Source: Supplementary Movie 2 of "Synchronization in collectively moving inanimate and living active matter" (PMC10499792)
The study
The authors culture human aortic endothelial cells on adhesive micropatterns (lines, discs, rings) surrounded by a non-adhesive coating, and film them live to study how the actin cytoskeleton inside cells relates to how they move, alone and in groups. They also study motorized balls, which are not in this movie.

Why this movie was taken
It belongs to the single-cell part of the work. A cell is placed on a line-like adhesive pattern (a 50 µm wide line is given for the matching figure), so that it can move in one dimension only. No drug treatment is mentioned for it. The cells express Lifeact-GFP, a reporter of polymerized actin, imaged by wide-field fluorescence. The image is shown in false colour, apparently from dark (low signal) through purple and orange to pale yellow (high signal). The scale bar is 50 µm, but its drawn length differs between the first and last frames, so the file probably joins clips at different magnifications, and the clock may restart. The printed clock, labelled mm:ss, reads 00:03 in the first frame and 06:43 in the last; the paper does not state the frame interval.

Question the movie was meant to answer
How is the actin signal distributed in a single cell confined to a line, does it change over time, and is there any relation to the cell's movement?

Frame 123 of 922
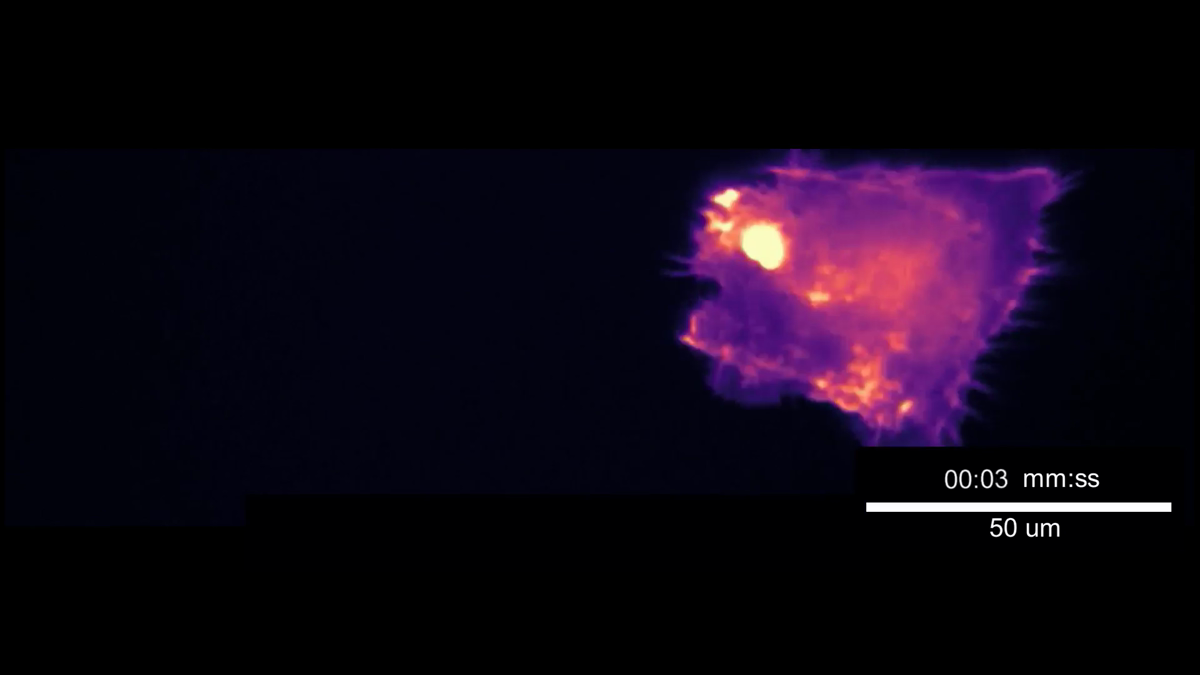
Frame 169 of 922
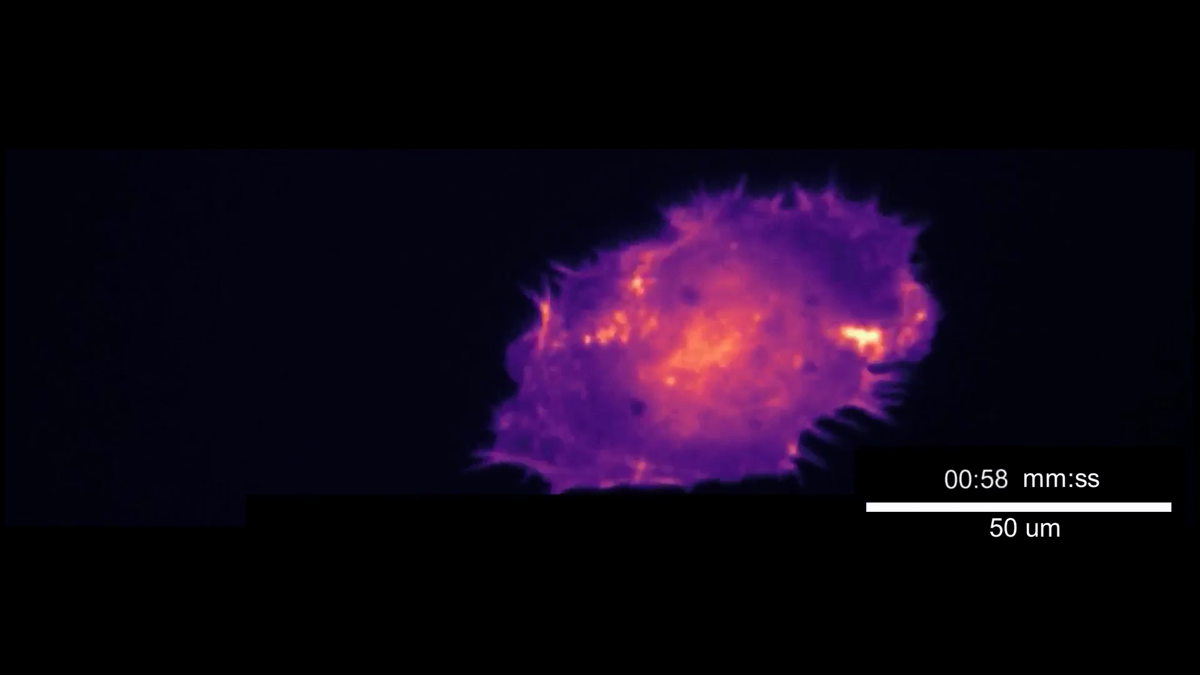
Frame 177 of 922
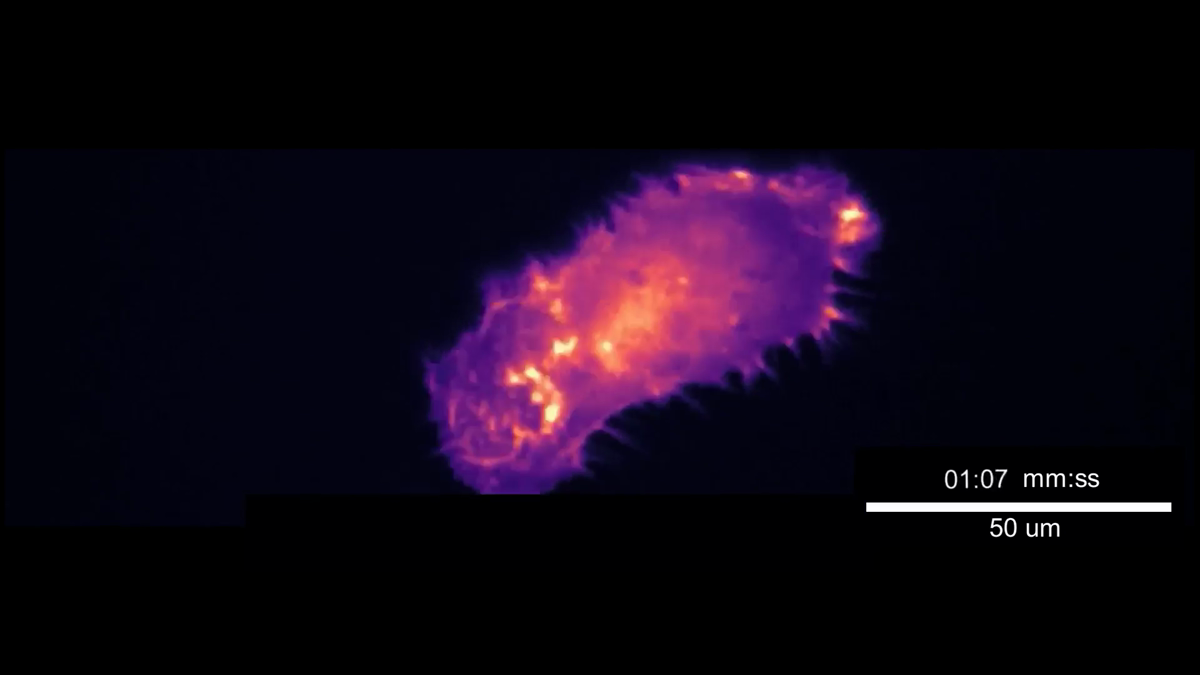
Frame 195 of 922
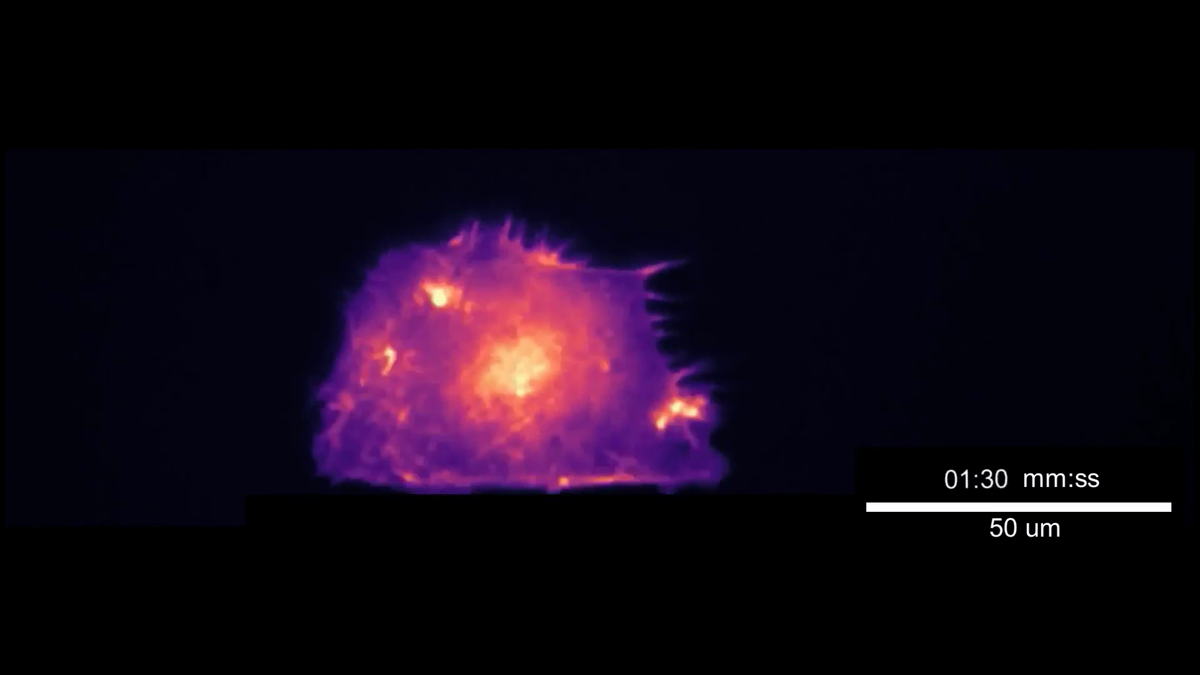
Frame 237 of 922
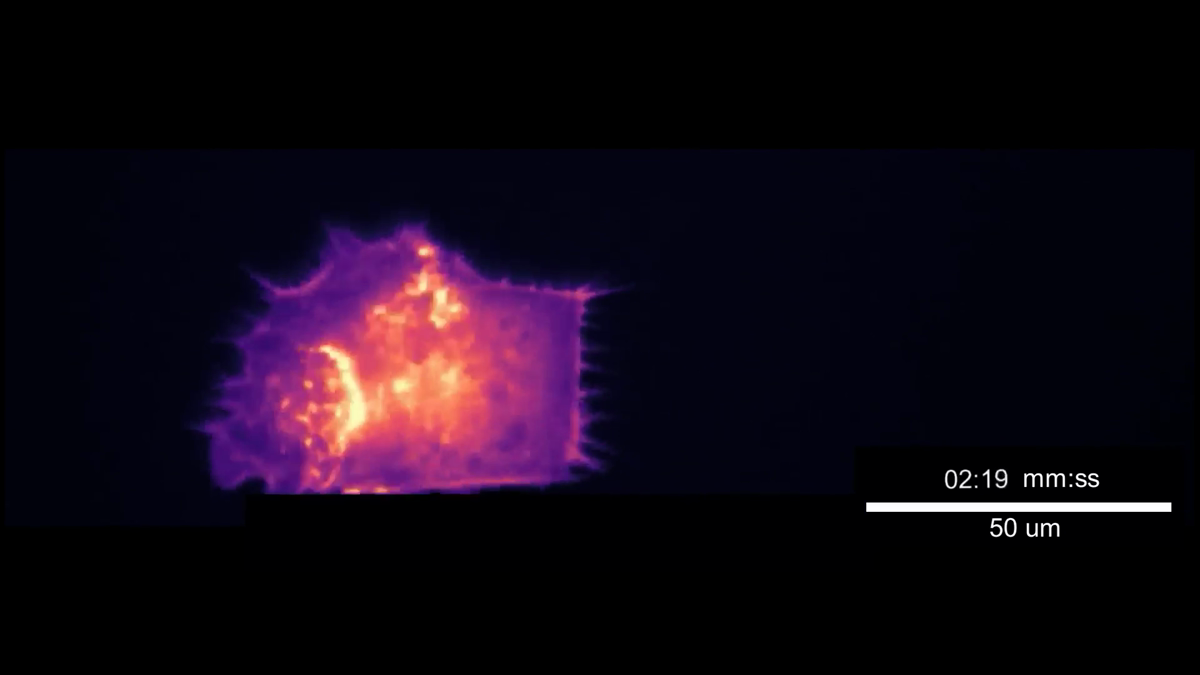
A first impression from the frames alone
The end that collapses is the one that has just lost its actin waves. In the frames, the first cell repeatedly snaps one end back: for example, about 28 µm is lost between 04:03 and 04:06 while arcs stand in the centre and near the end that holds. In my measurements, the yielding end had less local actin than the other just before all 11 withdrawals of 9 µm or more. The background frames waves as something related to movement, and the usual reading is that they push membrane out. This order suggests a second role: a passing wave renews an end's grip, and adhesions fail under tension once no wave has visited for a while. Integrin engagement behind ventral actin waves in other cells makes this plausible. The mechanism is inference, and this is one cell without perturbation.

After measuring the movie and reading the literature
Cell ends pull back as actin waves leave
In one blood-vessel cell filmed on a stripe, an end usually pulls back within about one movie sample of its actin wave fading, but ends left longer without a wave showed no higher risk of collapse, and the second cell in the file does not repeat the pattern for large collapses.

The first cell of Supplementary Movie 2 repeatedly pulls in one end, and these withdrawals tend to begin as an actin wave leaves that end. This is seen in one of the two stripe cells. The second shows no such dependence for large withdrawals (4/117 low-wave against 5/108 high-wave end-samples). The tests that would give cause, perturbing waves and imaging adhesions or myosin, cannot be run on this movie.

The withdrawals are real: 17 of 9 um or more, with 26 um lost in one sample around frames 323-325. Background is constant and summed fluorescence stays nearly level, so this is not a focus or exposure jump.

The reader's claim that the yielding end always has less actin is too strong: it is dimmer in 14 of 17 in the last sample and 10 of 17 over the last three. A stretched end is thin and dims in wide-field imaging. Counting wave-like structures instead, the yielding end falls from 37 to 14 to 9 um2 around onset while the other end rises from 20 to 45. Large withdrawals began in 16/101 low-wave and 3/125 high-wave end-samples, stable across thresholds and time shifts. Waves alternate between the ends. Against this, wave area has no effect of its own once end brightness enters a joint model, so thickness is not excluded.

The proposed meaning fails its own prediction. If waves renewed grip, risk should climb with time since the last wave. I detect no climb: 8/36, 2/15, 1/11 and 3/8 at one to four samples, p=0.67 for elapsed time. Numbers are small, and one threshold leans the reader's way (p=0.06). Wave area instead follows that end's outward velocity almost at once (rho about 0.5, gone within two samples), and big withdrawals are not preceded by significantly less wave than small ones. The simpler account is a protrusion-retraction cycle in which the end recoils when its wave goes. Contraction may supply the pull; one Movie 1 cell collapses with waves running inside.

The paper relates wave frequency to mean speed and shows kymographs of line cells (Fig. 1b,c, Supplementary Fig. 1g,h), but the passages read do not analyse withdrawals. The nearest opened work has endothelial edge cycles with Rho in retractions, wave-coordinated rear retraction and adhesion behind ventral waves. What is left as new is timing in one cell. A decisive test would film paxillin, traction and a volume marker with Lifeact in many cells.

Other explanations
1. Thickness. The signal is wide-field, so an end at full stretch is thin and dim. For: brightness falls with extension and area while total signal stays nearly level; in the joint model brightness carries the effect (-2.99) and wave area does not. Against: background-subtracted wave structure also falls before withdrawal, and extension is in the model. A fixed wave threshold can still be biased low in thin regions, so this is not excluded; a volume marker or TIRF would be needed. About 0.2 as the whole story.

2. Reader's reading: waves renew grip and adhesion fails after an unvisited interval. For: integrin engagement follows ventral waves in other cells (PMC3206032). Against: no detectable rise in hazard with time since the last wave (only 11 and 8 end-samples at 3 and 4 samples, so a weak test; at the 40 um2 threshold the trend is in the reader's direction, 3.59 against 2.67 samples, p=0.06); no repeat in clip B. No adhesion data. About 0.07.

3. Contraction pulse (Rho/myosin) sets the collapse and wave loss is incidental. For: sudden retractions with central brightening and one Movie 1 cell collapsing with waves running; Rho is active in endothelial retractions (PMC11378911). Against: does not by itself explain the wave dependence; no marker. About 0.1 as sole cause, compatible with the best explanation.

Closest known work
Nearest opened: PMC11378911 (keyword passages): single endothelial cells (HT-HUVEC) show minute-scale protrusion-retraction cycles, Rho absent in protrusions and active in retractions (mean -5.9 um/min for 5.0 min). Same: endothelial edge cycles. Differs: no travelling actin waves on stripes in the passages read.

PMC7380942 (opened): Rac/Rho waves link front and rear; the rear retracts when a wave REACHES it. Same: wave timing of end retraction. Differs: opposite sign, GTPases rather than actin.

PMC3206032 (opened): integrins engage matrix behind ventral actin waves. Same: the wave-adhesion link the reader relies on. Differs: the passages read do not test end collapse against wave absence.

PMC6705860 (opened): actin waves and pulsatile runs in microglia, also on 1-D tracks. Same: waves coupled to motion. Differs: waves run front to core; end collapse not analysed in the passages read.

PMC7850500 (abstract only): theory of excitable actin waves driving cell random walks. PMC7153896 (abstract only): pole-to-pole movement on short microlanes; no actin waves mentioned.

Left as new: only the timing of end withdrawal by wave exit in one stripe-confined endothelial cell.

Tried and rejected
- Raw end brightness as the wave measure: follows spreading.
- Time since last wave: null at thresholds 10, 20 and 40 um2 (p=0.39, 0.25, 0.06 in clip A; 0.42, 0.14, 0.16 in clip B) and within no-wave samples (p=0.67 in A, 0.61 in B). The wave-presence measure on the same clip A data is strongly positive.
- Wave over the preceding 3 or 6 samples: null.
- Joint logistic model: end brightness carries the effect, wave area does not. The two are correlated, so this does not settle which matters, but it counts against an independent wave effect.
- Clip B large withdrawals: null at all six settings (shift p 0.13-0.67). Any-size onsets lean the same way (for example 16/117 against 10/108) but weakly.
- Angular-sector edge test: failed its positive control, not counted.
- Inferno map: poor fit, replaced by magma.

